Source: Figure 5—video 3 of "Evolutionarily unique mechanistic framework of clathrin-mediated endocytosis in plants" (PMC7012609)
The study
The authors use electron microscopy and live TIRF microscopy, which lights only about the outer 100 nm of the cell, to follow clathrin-coated vesicles from the plasma membrane to the cell interior in Arabidopsis roots and hypocotyls.

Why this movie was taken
It is an example of an automated analysis of endocytic spots near moving endosomes. Seedling root epidermal cells express TPLATE-GFP (an endocytic adaptor) and CLC-tagRFP (clathrin light chain); only the clathrin channel is shown, in grey. Small foci are endocytic spots; larger structures are early endosomes/trans-Golgi network. Both panels show the same recording. Left (Exp.): tracked mobile endosomes, with red circles, blue tracks and a red square as the region around each. Right (Con.): the same tracks shifted by 50 pixels as controls. Green circles: tracks inside a square that are positive for both TPLATE and clathrin. Black asterisks: the end of a CME track. Root dual-channel imaging was at 1 frame per second; the printed clock runs 00:00 to 01:40. Scale bar 5 µm.

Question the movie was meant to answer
Is there any relation between where endosomes travel and where endocytic tracks end at the plasma membrane, compared with control regions?

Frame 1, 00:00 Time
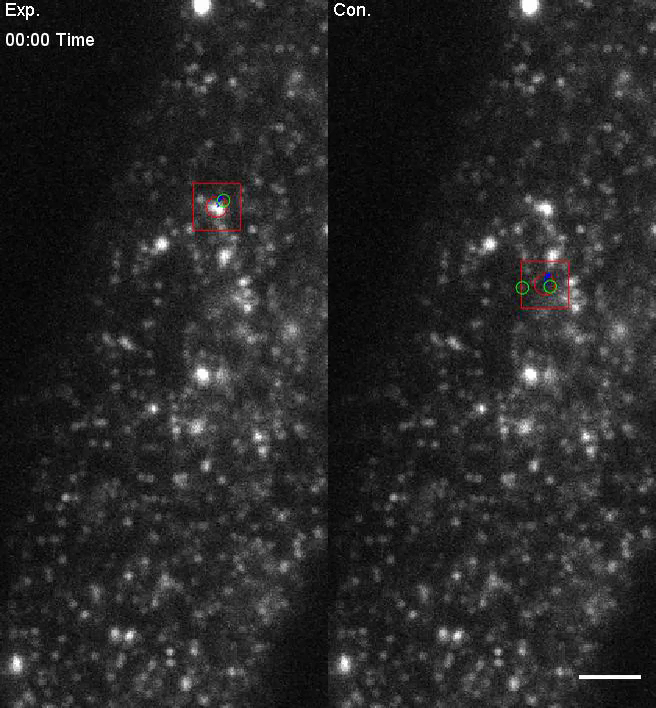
The outer cortex of a root epidermal cell is busy taking in plasma membrane, and clathrin light chain reports two populations of coated structure here. The many small, dim foci across the cell surface are mostly endocytic sites, where adaptors such as TPLATE recruit clathrin and the coat bends membrane and cargo into a vesicle. The fewer, larger and brighter bodies are early endosomes/TGN, which in plants receive endocytic cargo and also carry clathrin for their own budding. They are visible because they lie close enough to the membrane to enter the thin illuminated layer.

An endocytic site's track normally ends when its vesicle leaves the membrane or loses its coat; an aborted site also fades, so requiring TPLATE together with clathrin helps select genuine events. Endosomes in plant cells generally move along actin, so a passing one could collect new vesicles, or simply cross sites that finish independently. The shifted tracks estimate how often such coincidences occur by chance.

At 00:00, one bright endosome is being followed with a single double-positive site beside it, while the control region, empty of that endosome, already holds two. No track end is marked, so proximity alone says nothing yet about a relation.

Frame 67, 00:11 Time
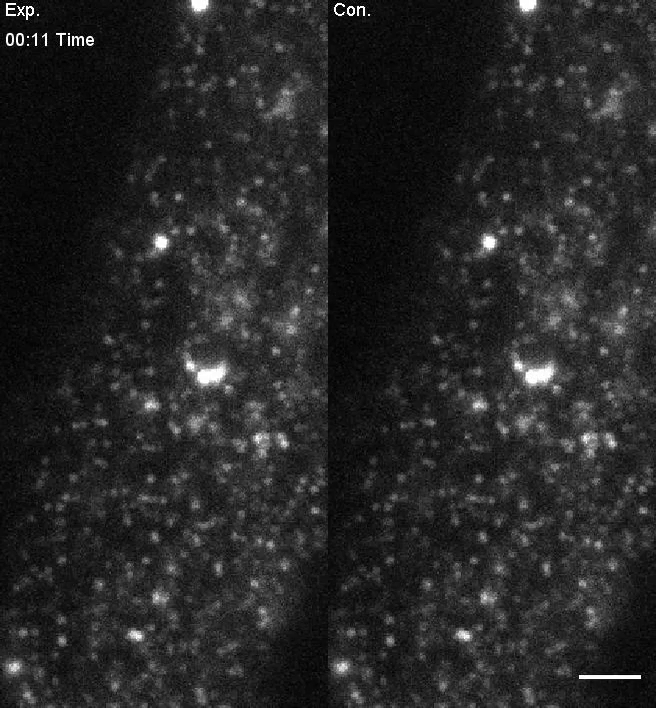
The tracked endosome pays only a brief visit to the cell cortex. It barely moves for about three seconds, shifts a short way by 00:05, and is gone from that spot by 00:07. It probably went deeper, beyond the thin illuminated layer, or was carried off quickly along actin; loss of clathrin is less likely over so short a time.

During the visit, up to two TPLATE- and clathrin-positive sites lie beside the endosome and about five in the control region. The first marked ending falls in that control: at 00:04 a site near its centre gets an asterisk and is gone a second later, with no bright endosome on it. The endosome's own two sites show no ending; they drop out because tracking stops. The membrane can hold many sites, and finish one, without an endosome nearby.

Deeper in the field, two endosomes/TGN bodies close up into one bright, curved structure by 00:11, with a smaller body at one end. This could be clustering, overlap or fusion, which clathrin signal alone cannot separate. Another bright body nearby stays put, so cortical endosomes differ widely in mobility.

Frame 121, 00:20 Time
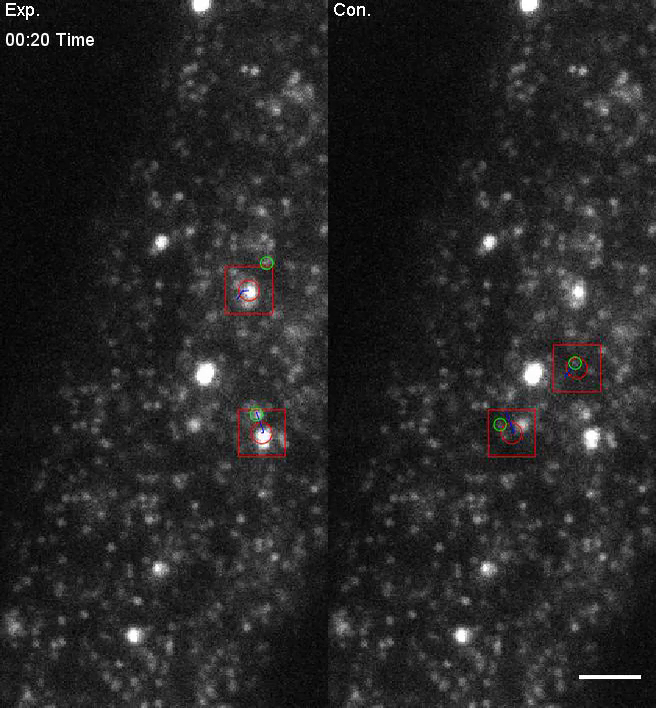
Two more endosomes/TGN bodies are now active at the cortex, and an endocytic track ends beside each. The one deeper in the field is first followed at 00:15, directly over a TPLATE- and clathrin-positive site. By 00:16 its track jumps about 1.5 µm into a clathrin-rich cluster that was already there, then stalls. That fits a short run along actin followed by docking, although the tracker may have switched to a neighbouring body. A second site, about 2.2 µm from the endosome's new position, ends at 00:16, too far for contact with its centre. The site it had overlapped keeps its position and mark through 00:20, so overlap did not promptly collect that vesicle.

The second endosome brightens from 00:14, probably by nearing the membrane, and shifts about 1 µm between 00:18 and 00:20. The site it overlaps gets an asterisk at 00:19, about 0.6 µm from its centre, just as it moves off. Pickup would fit that timing, but the endosome's own clathrin makes an ending there hard to judge. The controls hold one site each, without an ending.

The curved endosome pair has drawn into one compact body, strengthening the case for fusion or very tight clustering.

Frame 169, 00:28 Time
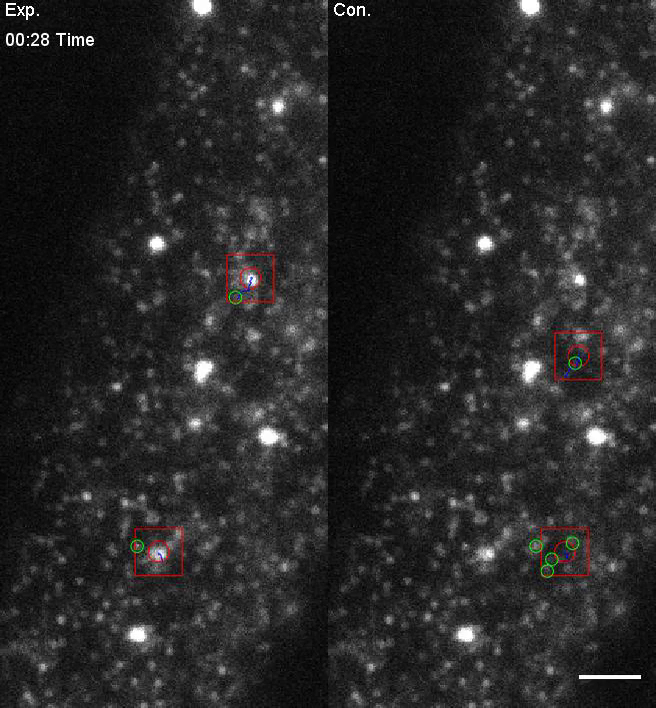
The endosomes/TGN bodies keep creeping and stalling at the cortex, and two endocytic tracks end near them in the same second. At 00:25 an asterisk marks a TPLATE- and clathrin-positive site about 1.9 µm from one endosome, which had edged toward it, and another marks the site about 1.6 µm from the stalled clathrin-rich cluster, the one that cluster's track had overlapped. The vesicles probably left or uncoated, but the gaps argue against direct contact, and the second site had outlasted the closest overlap by about ten seconds.

A third endosome, tracked from 00:23, has one site beside it while its control holds two to four. One control site is marked as ending at 00:23, consistent with endocytosis finishing without an endosome.

The cluster's tracking stops by 00:27 although its bright body remains, so the endosome did not leave. A site marked from 00:23 lies about 0.5 µm from the one that ended under the first endosome at 00:19; it could be a new site or the same one picked up again, so tracking gaps may count as endings.

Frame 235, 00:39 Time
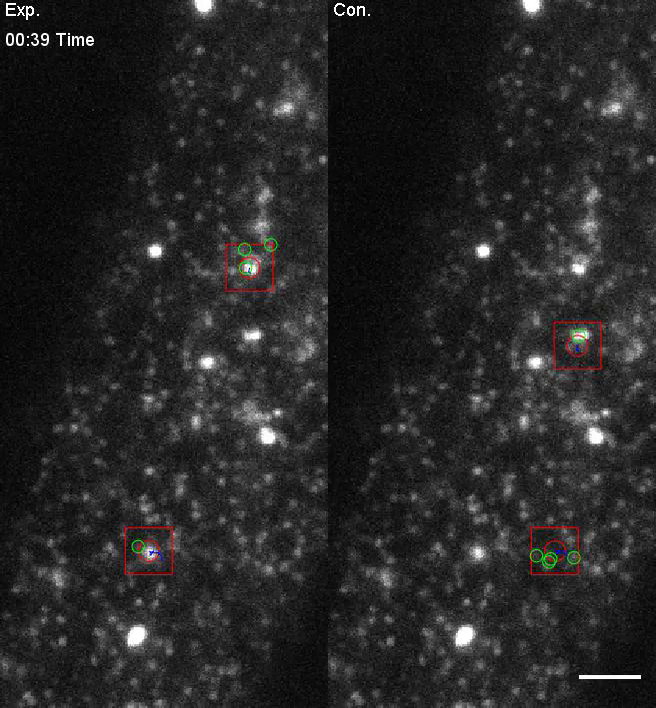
Three endocytic tracks end in control regions while none ends beside a tracked endosome. At 00:33 an asterisk marks a TPLATE- and clathrin-positive site in the lower control, about 1.2 µm from its centre, and two more mark sites in the upper control at 00:37 and 00:38. Their clathrin coats probably left with vesicles or disassembled, so sites finish without a followed endosome on them.

The endosome matching the lower control creeps about 0.8 µm toward a site, halving the gap to roughly 1 µm, yet that site keeps its mark through 00:39. Another endosome, tracked again from 00:32, holds one site beneath it and two nearby for about seven seconds with no end visible. Prolonged closeness therefore does not promptly end endocytosis.

The controls are not always free of endosomes: a bright elongated body, probably another endosome/TGN, strengthens inside the upper one by 00:39, roughly 2 µm from the two sites that ended there. The lower control is the cleaner case. So far the endings favour sites finishing independently.

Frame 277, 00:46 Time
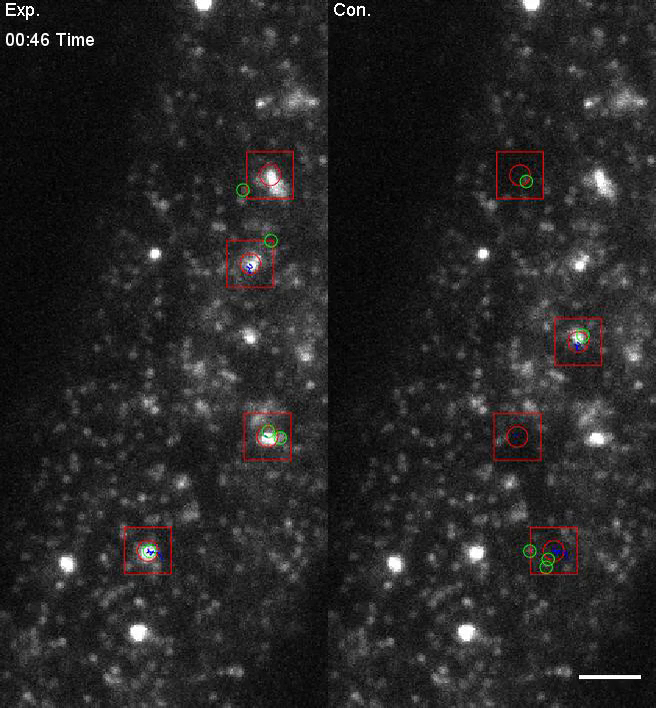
Three endocytic tracks end beside endosomes/TGN bodies within three seconds, and one ends in a control. One body, followed since 00:32, wobbles by only a fraction of a micrometre. A TPLATE- and clathrin-positive site about 1.7 µm away gets its asterisk at 00:43, and the site directly over the endosome gets one at 00:44. A third site, about 2.5 µm away, keeps its mark. The closer vesicle could have been collected, but it could also have finished on its own schedule after some ten seconds of overlap. The endosome's own clathrin also makes an ending directly over it hard to judge.

At 00:45 the site about 1 µm from the lowest endosome ends after at least 22 seconds beside it, so closeness alone had not hurried it. In the same second a site ends in that endosome's control, about 1.5 µm from its centre and with no bright body there. The two sets therefore still look alike.

Endosomes also exchange rapidly with the deeper cytoplasm: one bright body fades from 00:43 and is gone by 00:46, while another appears between 00:44 and 00:46. The long-lived clathrin-rich cluster, tracked again from 00:41, holds two sites without a visible ending.

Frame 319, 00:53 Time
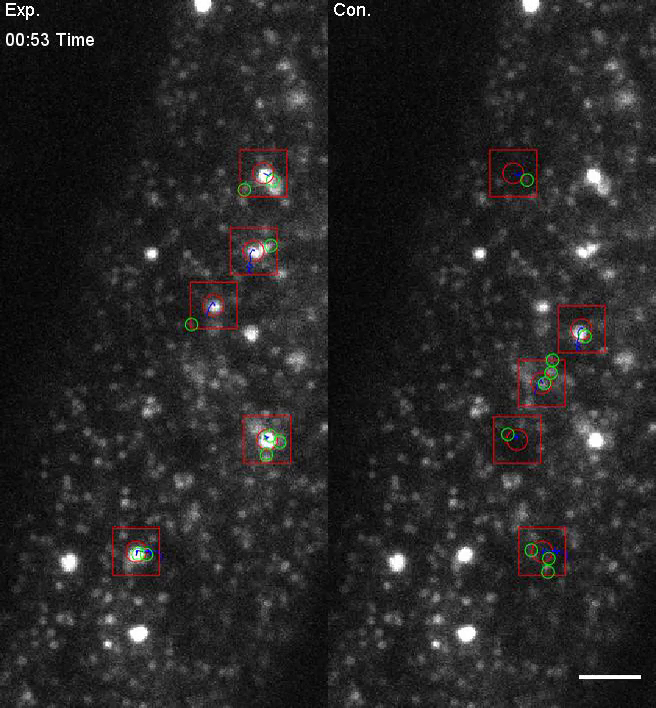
Endosomes/TGN bodies sweep past endocytic sites without ending them. One appears at the cortex within about a second, by 00:47, too abruptly for clathrin assembly on a new organelle. It probably moved in from deeper cytoplasm, then drifted about 1 µm away from a neighbouring TPLATE- and clathrin-positive site, which stayed in place. The endosome that had two endings beside it at 00:43–00:44 now moves roughly 1 µm toward its remaining site, closing to about 1.5 µm, yet that site also persists.

The lowest endosome gives a sharper test: it slides nearly 1 µm off the site it overlapped, and the site stays behind. That fits a coat still anchored to the plasma membrane, with no sign that the endosome took its vesicle.

The new endosome's control holds three sites throughout, and I see no asterisk in either set. Endocytosis thus continues with or without an endosome, and the paired endings now look less like a general rule of collection.

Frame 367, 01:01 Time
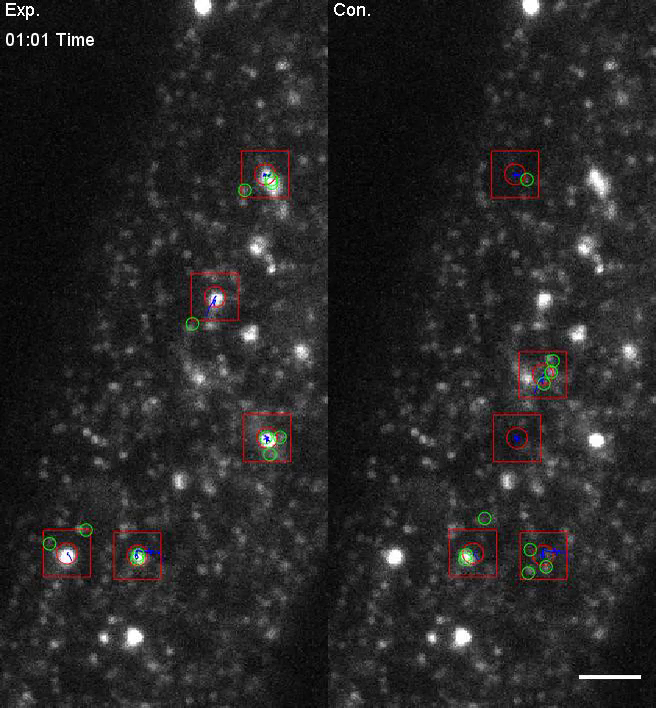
Endocytic tracks end only in control regions during these seconds, so sites go on finishing without an endosome. In the lowest endosome's control, with no bright body on it, a TPLATE- and clathrin-positive site ends at 00:54 after more than 20 seconds in view, and another ends at 01:00 in a crowded group. In the cluster's endosome-free control the single site also ends at 01:00, about 1.3 µm from the centre. The cluster itself keeps three sites, and no asterisk appears beside any tracked endosome.

A long-stationary endosome/TGN body near the lowest tracked one begins to creep, moving roughly 0.6 µm by 01:01. Two sites about 1.5–2.5 µm away persist. Its control region overlaps the neighbouring tracked endosome and the site on it, so that region is not a true endosome-free comparison.

Elsewhere, one bright body disappears by about 00:58, probably moving out of the illuminated layer, while another strengthens. The upper-middle endosome drops out of tracking by 01:00 although its body remains, so its site's lost mark says nothing about vesicle collection.

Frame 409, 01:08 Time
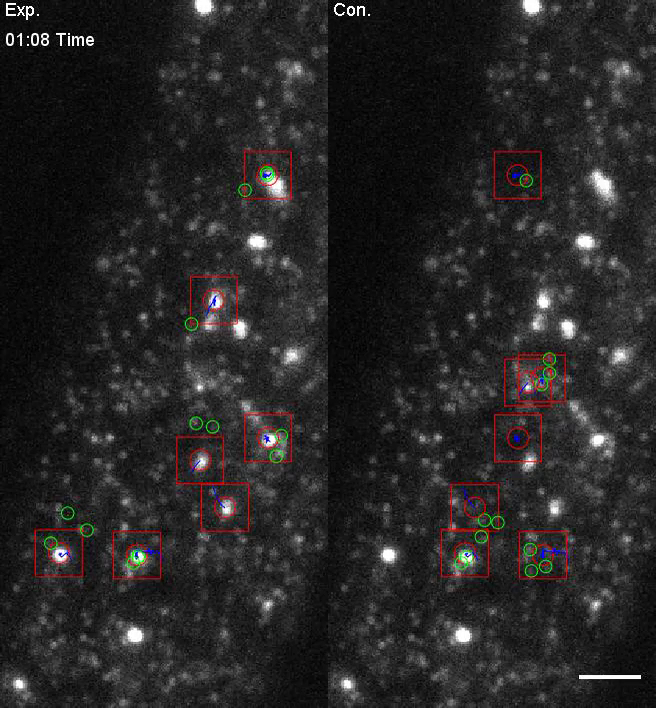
Endocytic tracks end at the same pace beside endosomes/TGN bodies and in controls, two each. At 01:02 an asterisk falls almost directly over the long-lived clathrin-rich cluster, while two other sites about 1–1.5 µm away persist. A vesicle may have left there, but the cluster's own clathrin, perhaps on TGN buds, could blur that track's end. In the controls, a site near the centre of an upper region ends at 01:03, beside a bright hazy patch that may be a deeper endosome, and one in the crowded lower region ends at 01:07 with no bright body on it.

Two endosomes become clear at the cortex by 01:05 and separate from about 2 to 4 µm by 01:08, each moving roughly 0.4–0.6 µm/s. Their opposite paths suggest independent transport, probably along actin, rather than shared drift. A site that lay about 1.2 µm from one ends at 01:07, when that endosome has already moved off to about 1.7 µm. That is the wrong direction for simple arrival and pickup, though a vesicle could have left earlier than the track end. The far-left endosome closes to about 1.2 µm from another site, which persists.

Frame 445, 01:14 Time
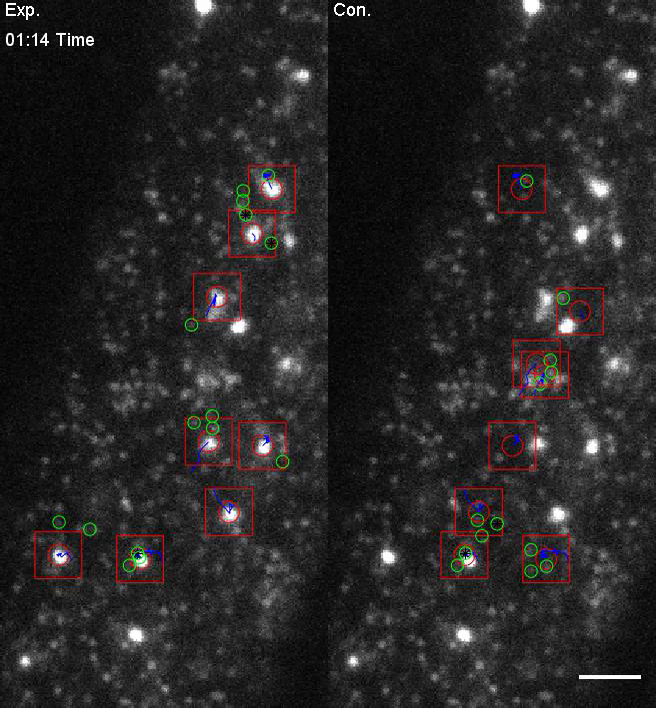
Endocytic tracks now finish more often near endosomes/TGN bodies, six times in six seconds, with two endings in controls. A TPLATE- and clathrin-positive site about 1 µm from the middle-right body gets an asterisk at 01:09. At 01:11 one ends directly over the uppermost body, where the organelle's own clathrin blurs the reading, and at 01:13 one ends about 1.2 µm from the nearly still far-left endosome, after sixteen seconds beside it. At 01:14, two more asterisks mark sites roughly 1.6 µm on either side of an upper-middle body that has moved less than 1 µm. Most of these gaps argue against direct engulfment, although the coats may have released vesicles there.

The sixth, at 01:14, lies about 0.6 µm from the centre of the lowest endosome. It also appears in the control, because the shifted region of the far-left endosome falls on this same body, so it cannot separate the two conditions. A separate control site, about 1.7 µm from its region's centre, ends in the same second.

Elsewhere, one endosome moves about 1.6 µm, coming within roughly 1.2 µm of a site that persists. The clathrin-rich cluster's track shifts onto its brighter neighbouring part, probably a tracker switch, while the site stays put. More endosomes and sites are being followed now, so local site density or chance could explain this burst.

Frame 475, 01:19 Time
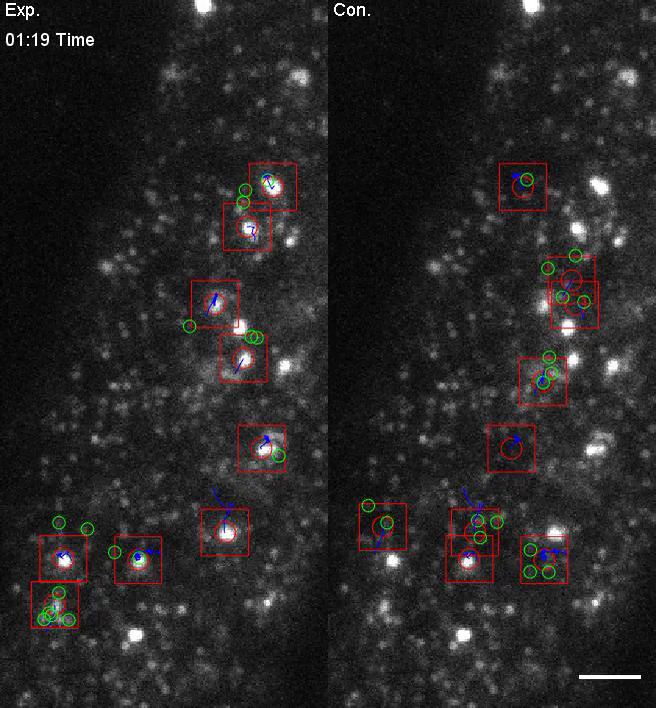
Endosome/TGN traffic speeds up, yet the endocytic sites it crosses mostly hold on. One endosome, probably the body that had three TPLATE- and clathrin-positive sites beside it, dims and reappears. It then travels about 7 µm in five seconds, with one step above 3 µm/s, a speed that fits an actin-based run; its sites lose their marks because the region left.

The sharpest test is at the lower left, where an endosome moves roughly 2 µm between 01:17 and 01:19 into a group of five sites, overlapping some. All five keep their marks and positions as it dims, perhaps by sinking deeper, so passage alone does not gather vesicles.

One track does end at 01:18, about 1.5 µm from the lowest endosome. The control region overlapping that body loses the same site, so this ending again cannot discriminate. The two sites marked as ending at 01:14 beside the upper body are gone by 01:15, as expected.

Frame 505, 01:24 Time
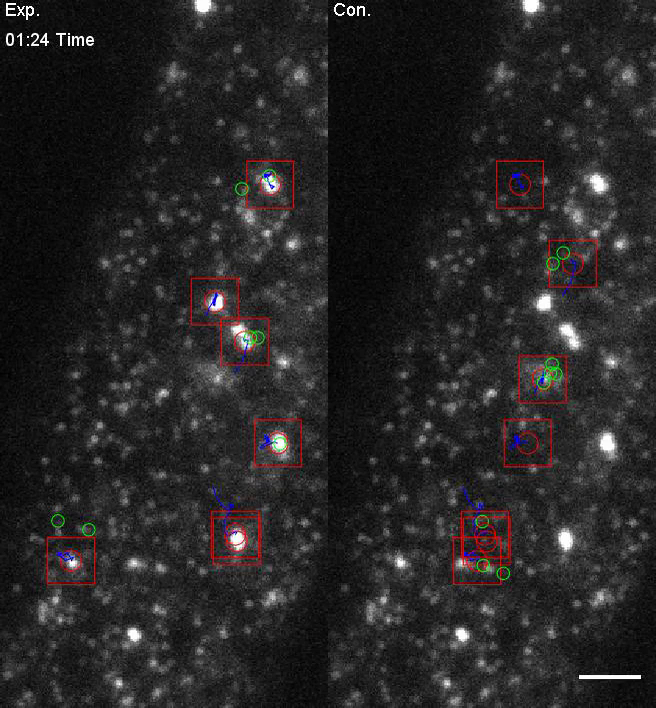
Endocytic tracks end more often in controls than beside endosomes/TGN bodies here, four against two. All four control endings come at 01:22, in separate sites: one in the uppermost region, two in upper-middle regions and one lower down. The first, in view for more than 30 seconds, has no endosome on it, and another lies well clear of any bright body, so sites again finish without one.

Beside endosomes, a site about 2.3 µm from an upper-middle body ends at 01:20 after more than 30 seconds near that almost stationary organelle. At the middle right, a site about 1 µm from an endosome ends at 01:23, while the body shifts toward it and becomes more compact; another mark lies over that body by 01:24.

The clearest persistence comes where one body jumps about 1.7 µm in a second onto two TPLATE- and clathrin-positive sites and docks against a bright neighbour. Both sites keep their marks through 01:24, so arrival does not force prompt vesicle collection. The two bodies form an elongated pair, in contact or fusing.

The lowest endosome stretches and gives way to two dimmer bodies, perhaps by fission or separation of clustered TGN elements. The lower-left endosome drifts off and its tracking stops; its sites therefore leave the analysis without a shown ending. One endosome now carries two overlapping tracks, which could double-count nearby endings.

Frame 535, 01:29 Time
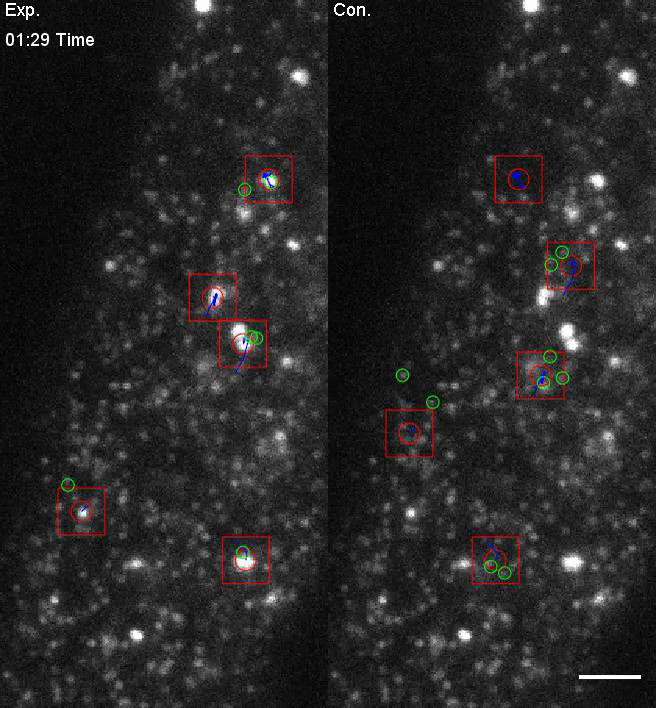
Endosomes/TGN bodies keep moving past endocytic sites, while the only track end I can see falls in a control region. There, four TPLATE- and clathrin-positive sites lie together and an asterisk marks one at 01:26; the other three persist. A faint clathrin-rich haze fills that region, perhaps a deeper endosome, so it is not a clean endosome-free case.

The lower-left endosome travels nearly 3 µm in about four seconds, probably along actin, and overlaps a site at 01:27 that keeps its mark through 01:28. Two bodies are resolved there at 01:28, either a split or a second arrival, and only one remains tracked at 01:29. That site has then lost its mark without a visible asterisk, so collection is not shown.

The middle-right endosome dims and disappears by 01:29, probably sinking deeper; its site's lost mark is therefore uninformative. The docked pair still shows two lobes beside persistent sites, favouring contact over fusion.

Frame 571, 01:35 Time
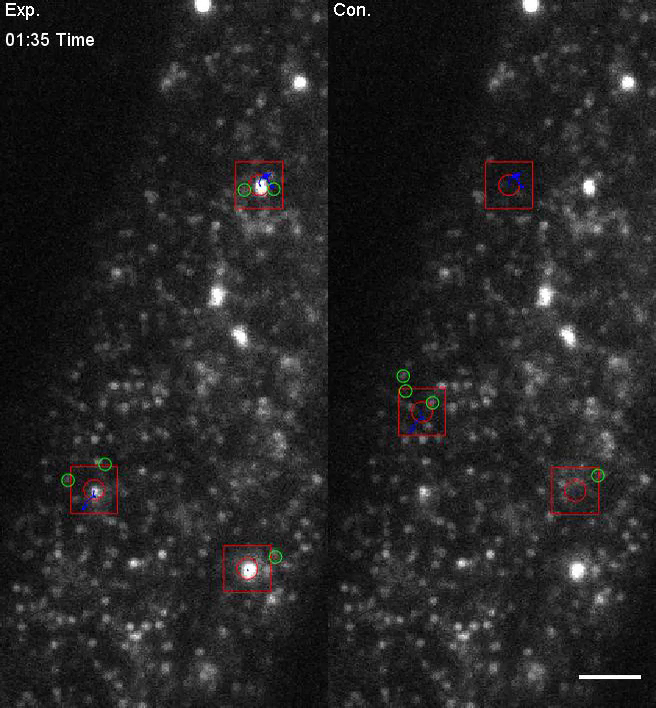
One endocytic track ends against the docked endosome/TGN pair: at 01:30 one of its two TPLATE- and clathrin-positive sites, about 1 µm from the tracked centre, gets an asterisk, ten seconds after the pair came together, while the other is still marked at 01:31. The delay and the surviving neighbour do not suggest that contact itself triggers collection. No control ending is marked.

The haze noted at 01:26–01:29 now looks like an endosome/TGN body: it sharpens into a bright spot at 01:31–01:32 and vanishes within a second, probably dipping into and out of the illuminated layer. The marked control ending there was therefore probably not endosome-free.

The upper endosome creeps nearly 1 µm off a site that it overlapped and toward another. Both stay marked about 1.2 µm away, fitting coats anchored independently of the organelle. The lower-left endosome moves nearly 2 µm, mostly by 01:32, while two neighbouring sites persist. A dimmer body followed from 01:30 fades by 01:35, removing its site from analysis.

The docked pair draws into one compact body, so my preference for contact over fusion weakens. Tracking stops there by 01:32, making the remaining site's lost mark uninformative. A site touching the lowest endosome loses its mark at 01:35, but the endosome's track restarts then too.

